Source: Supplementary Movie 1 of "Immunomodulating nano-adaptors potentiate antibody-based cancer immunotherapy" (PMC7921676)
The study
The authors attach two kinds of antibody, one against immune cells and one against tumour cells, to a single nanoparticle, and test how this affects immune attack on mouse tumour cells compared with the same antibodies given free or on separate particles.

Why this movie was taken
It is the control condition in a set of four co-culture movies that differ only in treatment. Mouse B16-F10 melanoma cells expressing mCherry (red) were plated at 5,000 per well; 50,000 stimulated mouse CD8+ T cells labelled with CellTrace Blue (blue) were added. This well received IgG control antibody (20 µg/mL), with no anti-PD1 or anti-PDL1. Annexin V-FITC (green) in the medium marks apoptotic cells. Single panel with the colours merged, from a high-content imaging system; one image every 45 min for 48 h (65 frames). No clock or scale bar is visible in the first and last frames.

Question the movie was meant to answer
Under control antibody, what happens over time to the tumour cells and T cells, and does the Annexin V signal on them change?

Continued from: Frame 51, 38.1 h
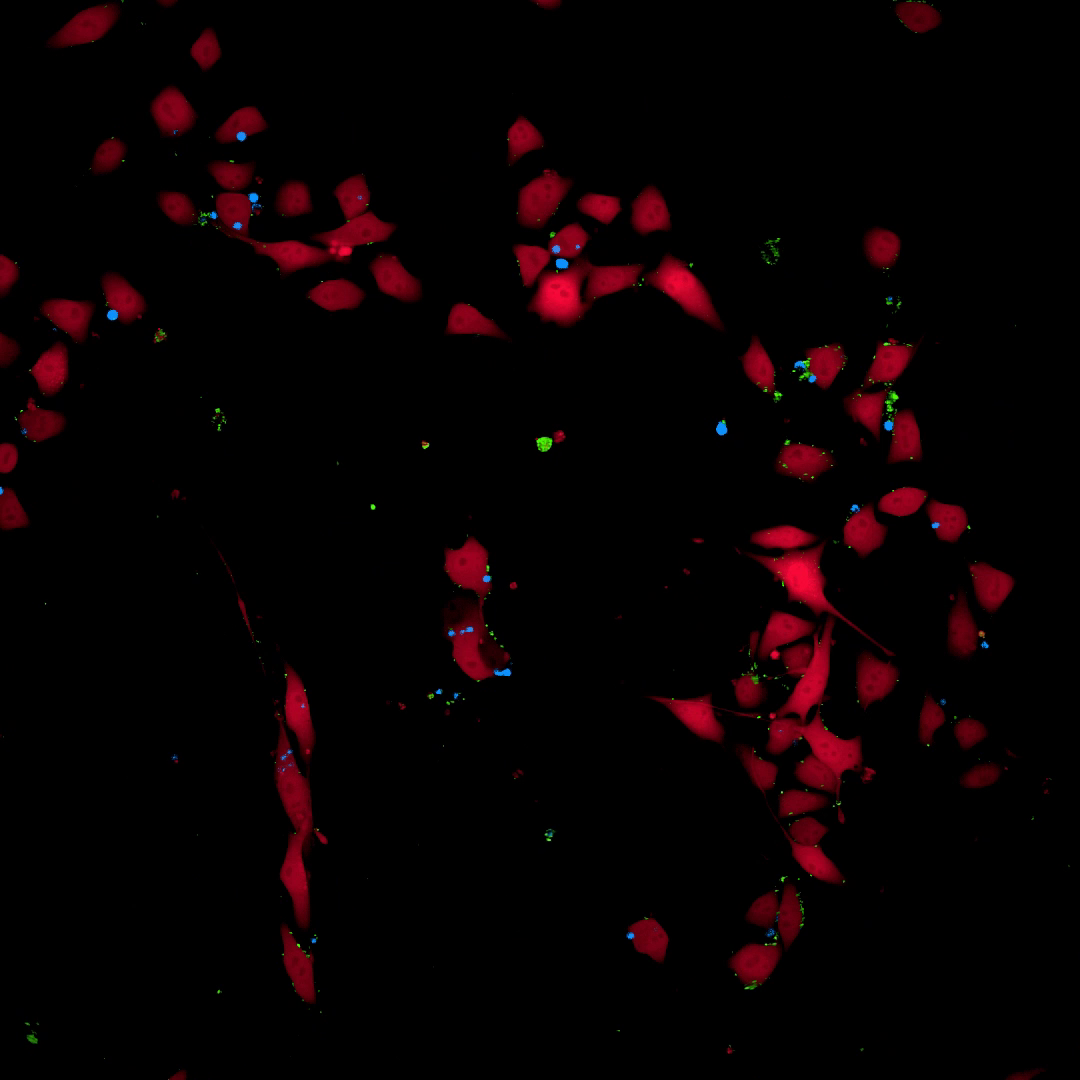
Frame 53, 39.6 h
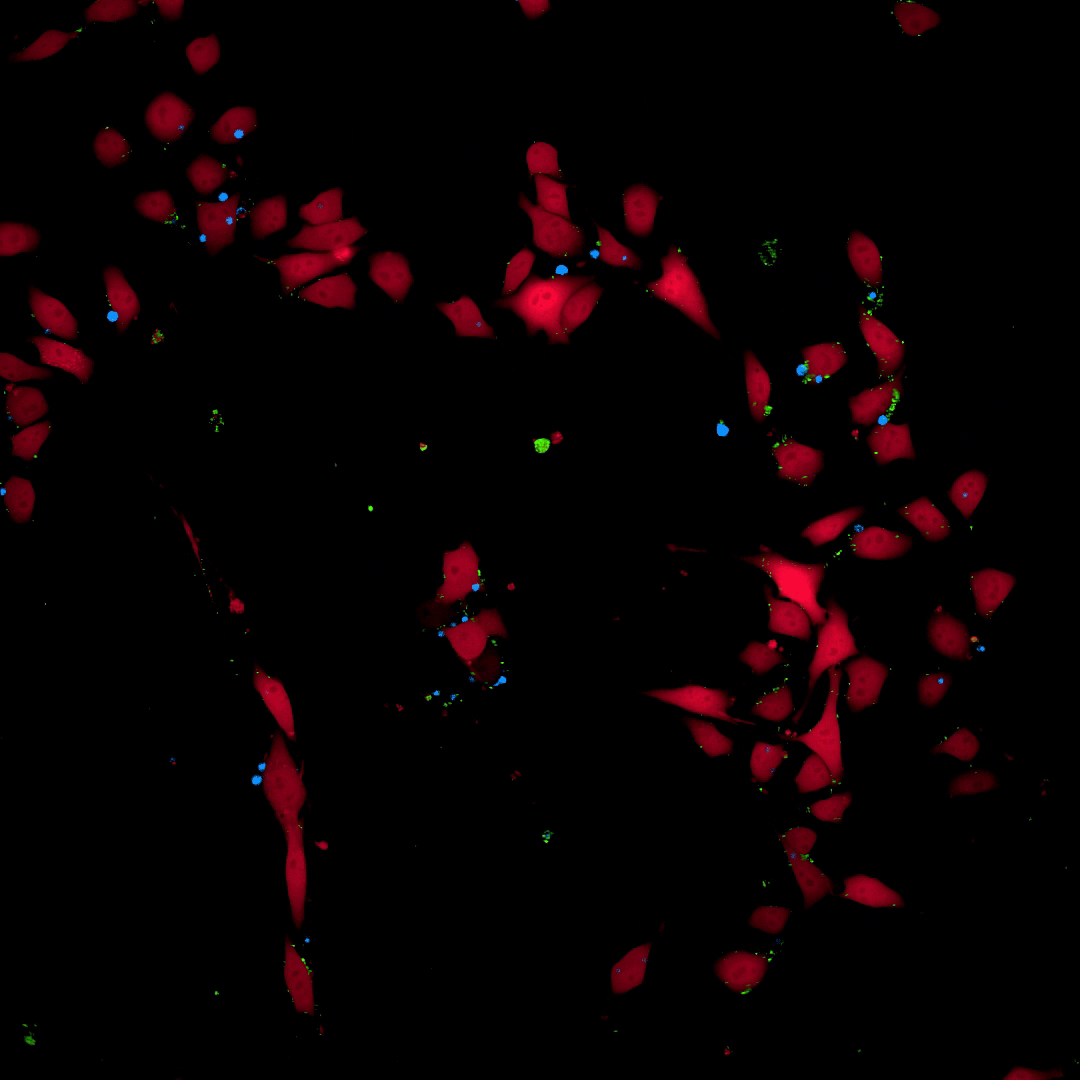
The melanoma keeps its hold at roughly 75–80 cells by my count, gaining mainly by crawling in at the left and top edges, with no clear mitosis. In the upper centre, the bright tumour cell looks smaller and rounder at 38.9 h and spread again by 39.6 h without daughters; most cells look smaller at 38.9 h because the field drifts out of focus, so much of that change is probably optical. Its neighbour does draw in over it. In the right-hand column, the bright spindle retracts its long process, and lower down one cell leaves the chain for open substrate.

In the upper-left cluster, an mCherry bead from the dead cell stays with its living neighbour, favouring adhesion or engulfment.

T-cell loss is less than it seemed: two compact, bright CellTrace bodies sit beside the lower-left spindle where only specks remained, and the T cell above the right-hand cluster is compact again among Annexin V granules. Focus or movement beneath tumour cells probably explains some fading, so the T cell now dimming on the isolated lower tumour cell need not be dying.

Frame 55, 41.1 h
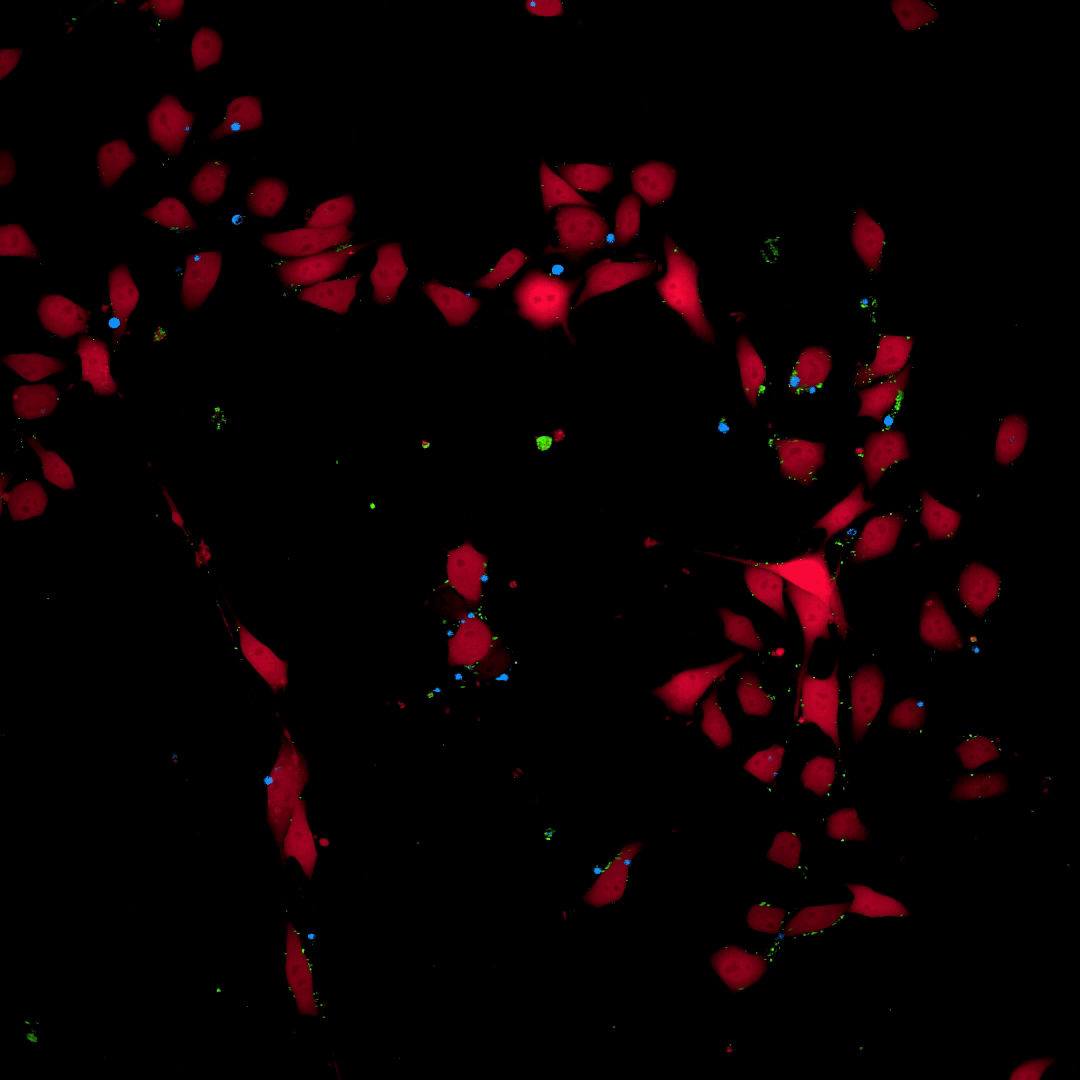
The melanoma remains motile and intact at roughly 75–80 cells by my count, with no clear mitosis. In the right-hand column, the bright spindle re-extends its long process by 40.4 h while its body pulls over its neighbour; by 41.1 h the process thins and leaves an mCherry bead at its former tip, consistent with rear retraction. In the upper centre, the cell overlapped by its bright neighbour slides out and elongates.

CD8+ T-cell contacts remain passive or ineffective. The isolated lower tumour cell crawls upward with two compact CellTrace bodies at its margins, so the dimming there was not T-cell loss. In the upper-left cluster, a tumour cell crawls away, leaving one CellTrace body behind. The isolated T cell on the right loses about a third of its labelled area between 39.6 and 41.1 h and turns ragged with a little Annexin V, possibly early apoptosis.

The dead tumour cell's large mCherry bead is gone by 41.1 h. A short row of Annexin V granules and a tiny mCherry remnant now lie along the border where it sat, consistent with the corpse breaking up late and exposing phosphatidylserine, while the cells beside it survive.

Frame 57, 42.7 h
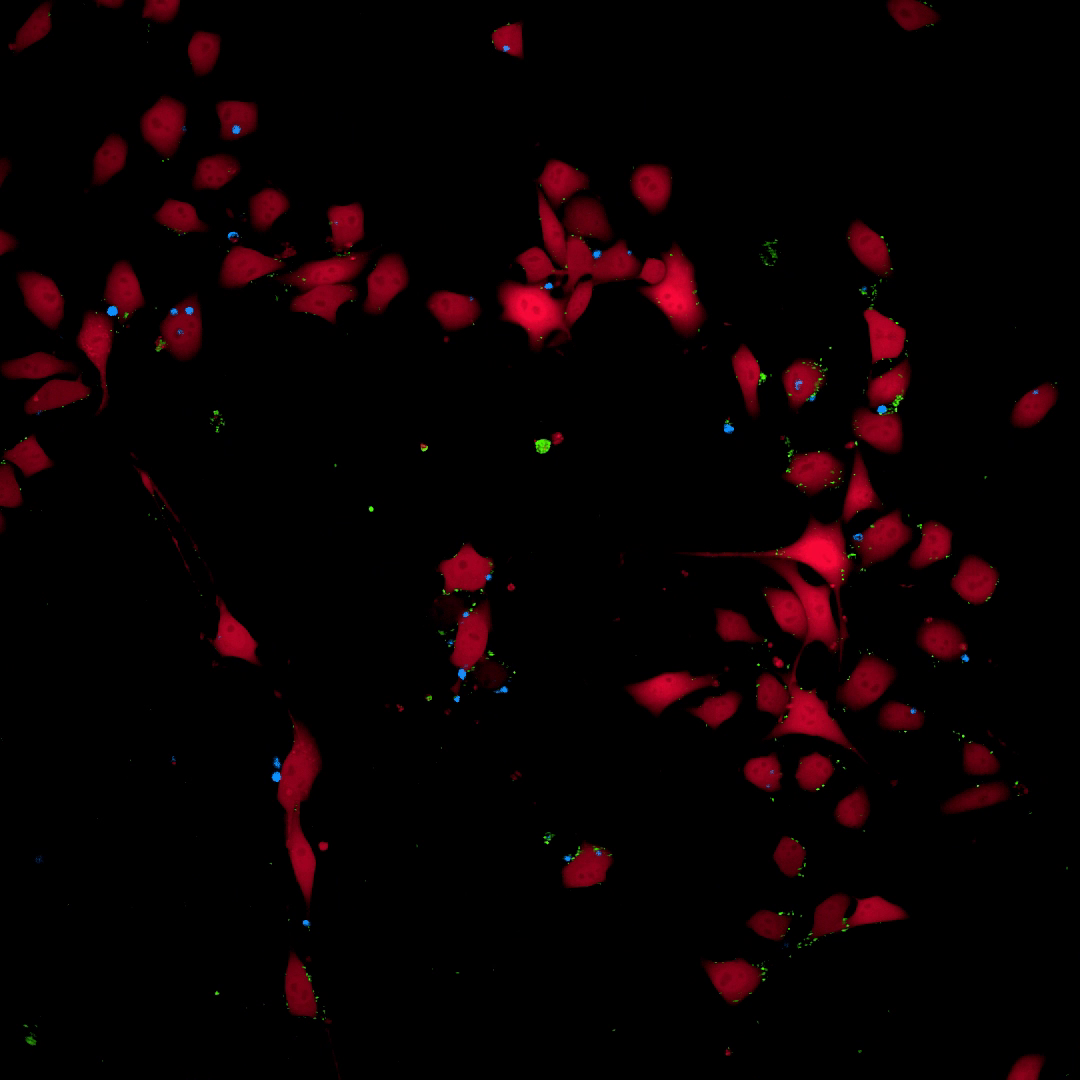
The melanoma is dividing again while its T-cell contacts stay ineffective, reaching roughly 80 cells by my count. In the upper centre, an elongated tumour cell is replaced by 41.9 h by two smaller cells, one rounded, which separate by 42.7 h: most likely daughters. A second smooth, rounded cell nearby gives way to two over the next frame, though separation of overlapping cells could also explain this. A T-cell-bearing tumour cell also crawls in from the top edge.

In the right-hand column, the bright spindle's long process becomes straighter and stronger, so the rear retraction I inferred at 41.1 h was incomplete. Its body meanwhile moves up, leaving the process probably anchored and under tension.

Tumour partners of CD8+ T cells remain intact. Beside the upper-centre cluster, a bright CellTrace body shrinks to a small spot, while the isolated right-hand T cell stays ragged without a clear rise in Annexin V. Both may be deteriorating, but early apoptosis in the latter remains unsupported.

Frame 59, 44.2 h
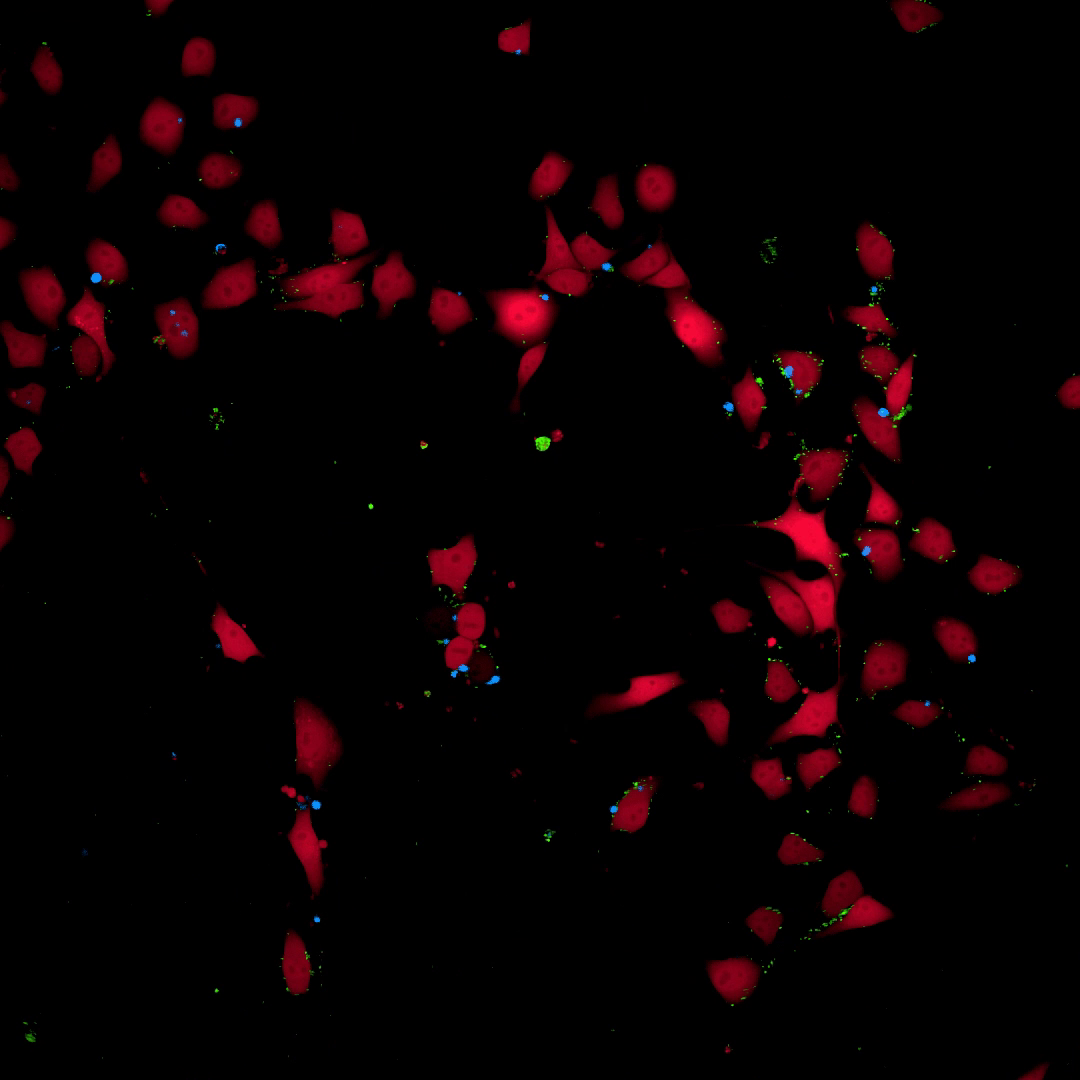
The melanoma is in another burst of division and reaches roughly 80–85 cells by my count. In the central group, a tumour cell bordered by several CellTrace bodies becomes two rounded daughters by 44.2 h; most of those bodies are old, formerly motionless remnants swept up by the group, so this is division amid T-cell debris rather than under attack. At the top of the right-hand column and near the left edge, two others become rounded pairs by 43.4 h, then separate and spread within 45 min. Nothing here suggests that T cells stall the cell cycle.

In the right-hand column, the bright spindle's long process thins at 43.4 h and is almost gone by 44.2 h, leaving mCherry beads, so rear retraction is now nearly complete. At lower left, the beaded trail also breaks up. Between two spindles there, mCherry beads appear beside CellTrace fragments and one compact T cell; both spindles survive, so the beads are probably shed or torn-off cytoplasm.

The isolated right-hand T cell, nearly stationary until now, shifts as a tumour cell crawls against it. It has not regained the size it lost after 39.6 h and carries Annexin V specks, so it may still be failing. Elsewhere Annexin V remains as granules around intact tumour cells, without a clear rise.

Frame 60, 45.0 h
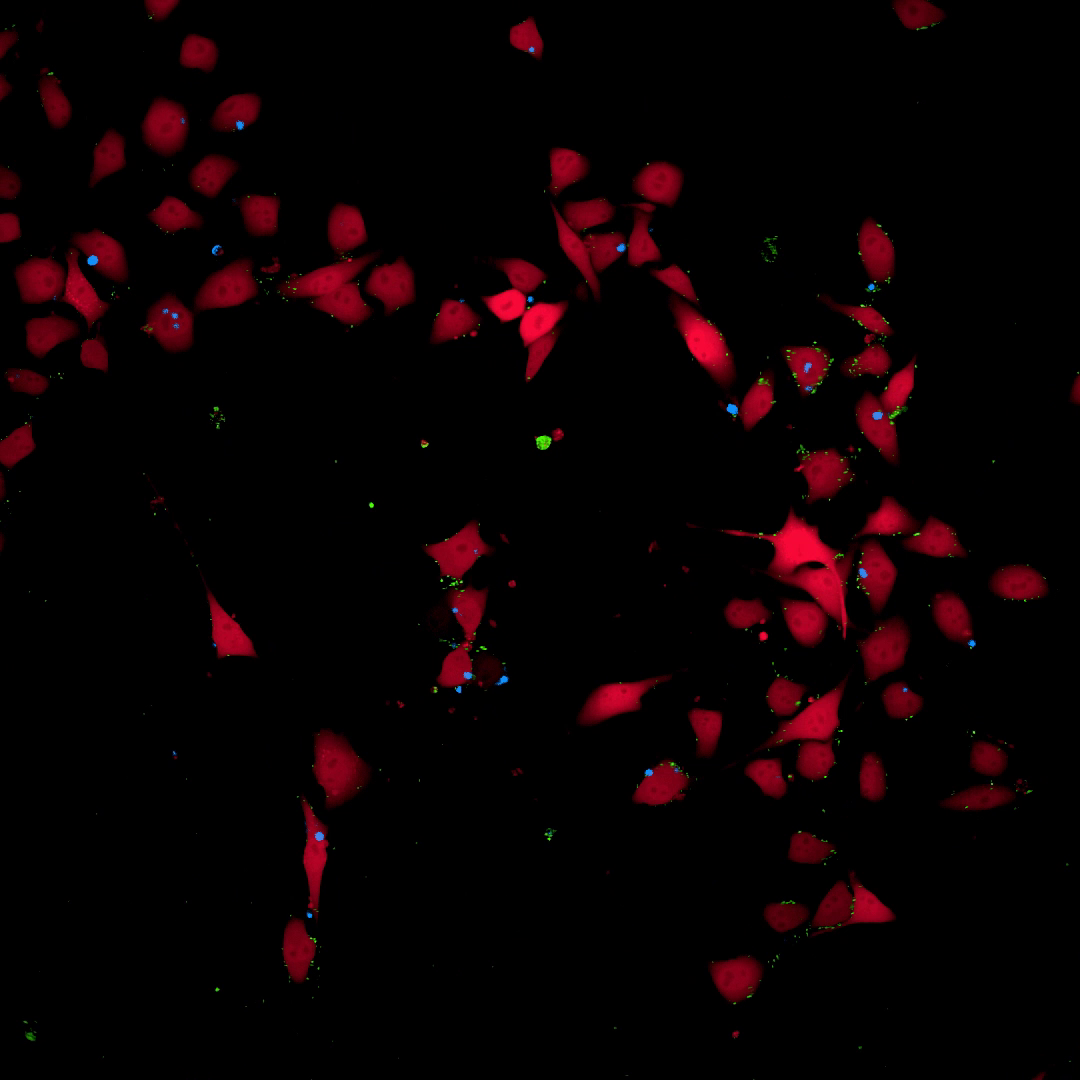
The melanoma keeps completing divisions alongside its CD8+ T cells, holding at roughly 80–85 cells by my count. In the upper centre, the large bright tumour cell with a CellTrace body at its edge is replaced by two smaller cells of similar mCherry brightness, most likely daughters, with the CellTrace body still beside them. In the central group, the rounded daughters seen at 44.2 h separate and spread again. Small mCherry fragments and Annexin V granules lie between them, but both cells stay intact, so this is probably shed material.

In the right-hand column, the bright spindle finishes pulling in its long process, leaving a short tail as it extends the opposite way. At lower left, the two spindles part, and the compact T cell now lies on the lower one, which stretches; most mCherry beads between them are gone, perhaps dispersed or taken up.

Annexin V granules still ring several living tumour cells without spreading over them, giving no new evidence of killing.

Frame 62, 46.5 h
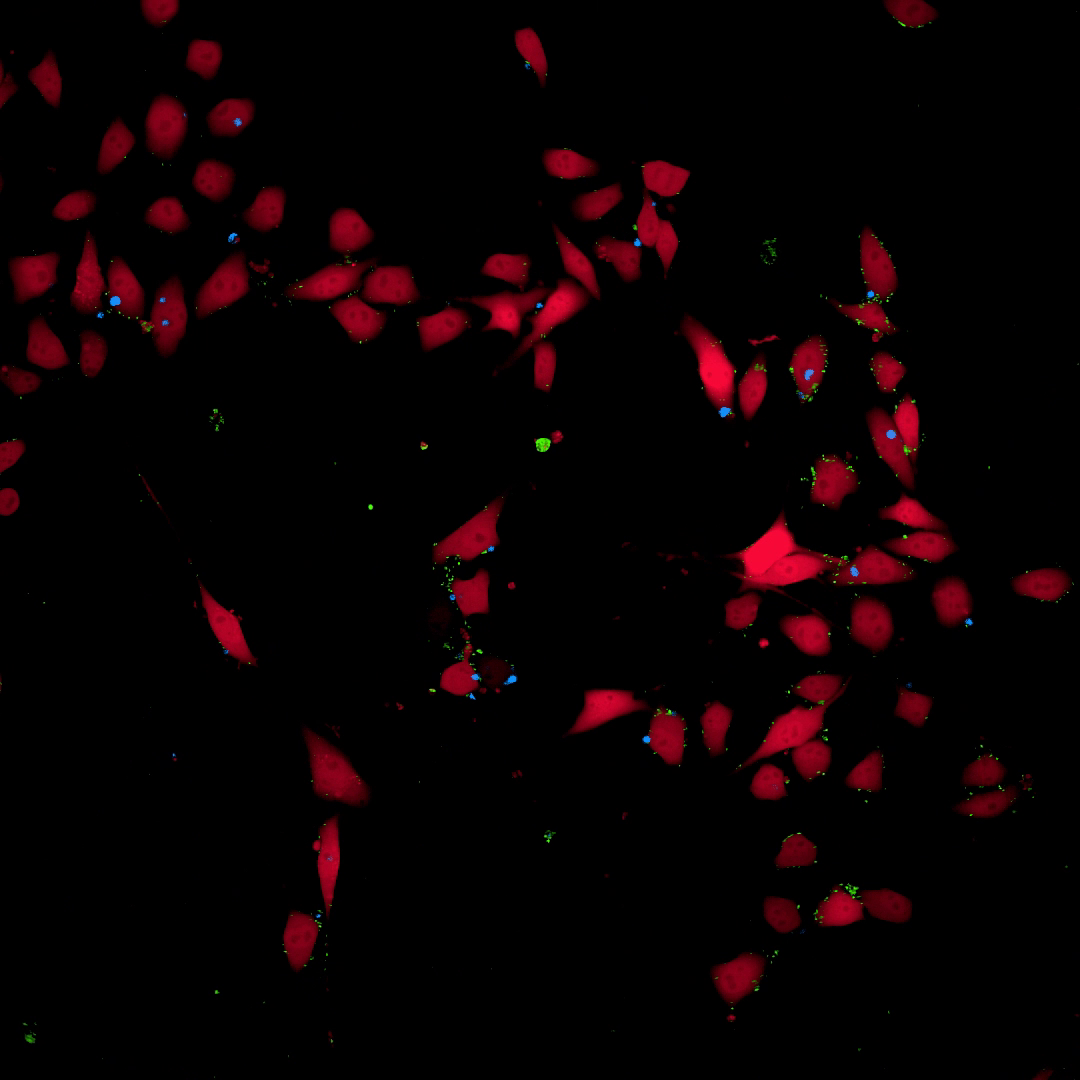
The melanoma spends this interval spreading and rearranging, with no clear new division and still roughly 80–85 cells by my count. In the upper centre, the two small, bright cells flatten: one becomes star-shaped, the other elongates with a tail, as re-adhering daughters would. The CellTrace body stays beside them. In the right-hand column, the bright spindle's leftward process thins and breaks into faint mCherry beads as its body compacts against its neighbour. At lower right, two overlapping cells swap sides and separate, both intact.

CD8+ T cells remain ineffective against these partners. In the right-hand column, a tumour cell stretches sideways with its T cell still aboard. At lower left, the T cell on the lower spindle sits at its edge at 45.7 h, then is no longer evident; only a faint spot remains on the intact spindle. It may have detached, left focus or broken up.

Annexin V granules gather on one lower-right cell, but it keeps its mCherry, favouring surface debris over apoptosis.

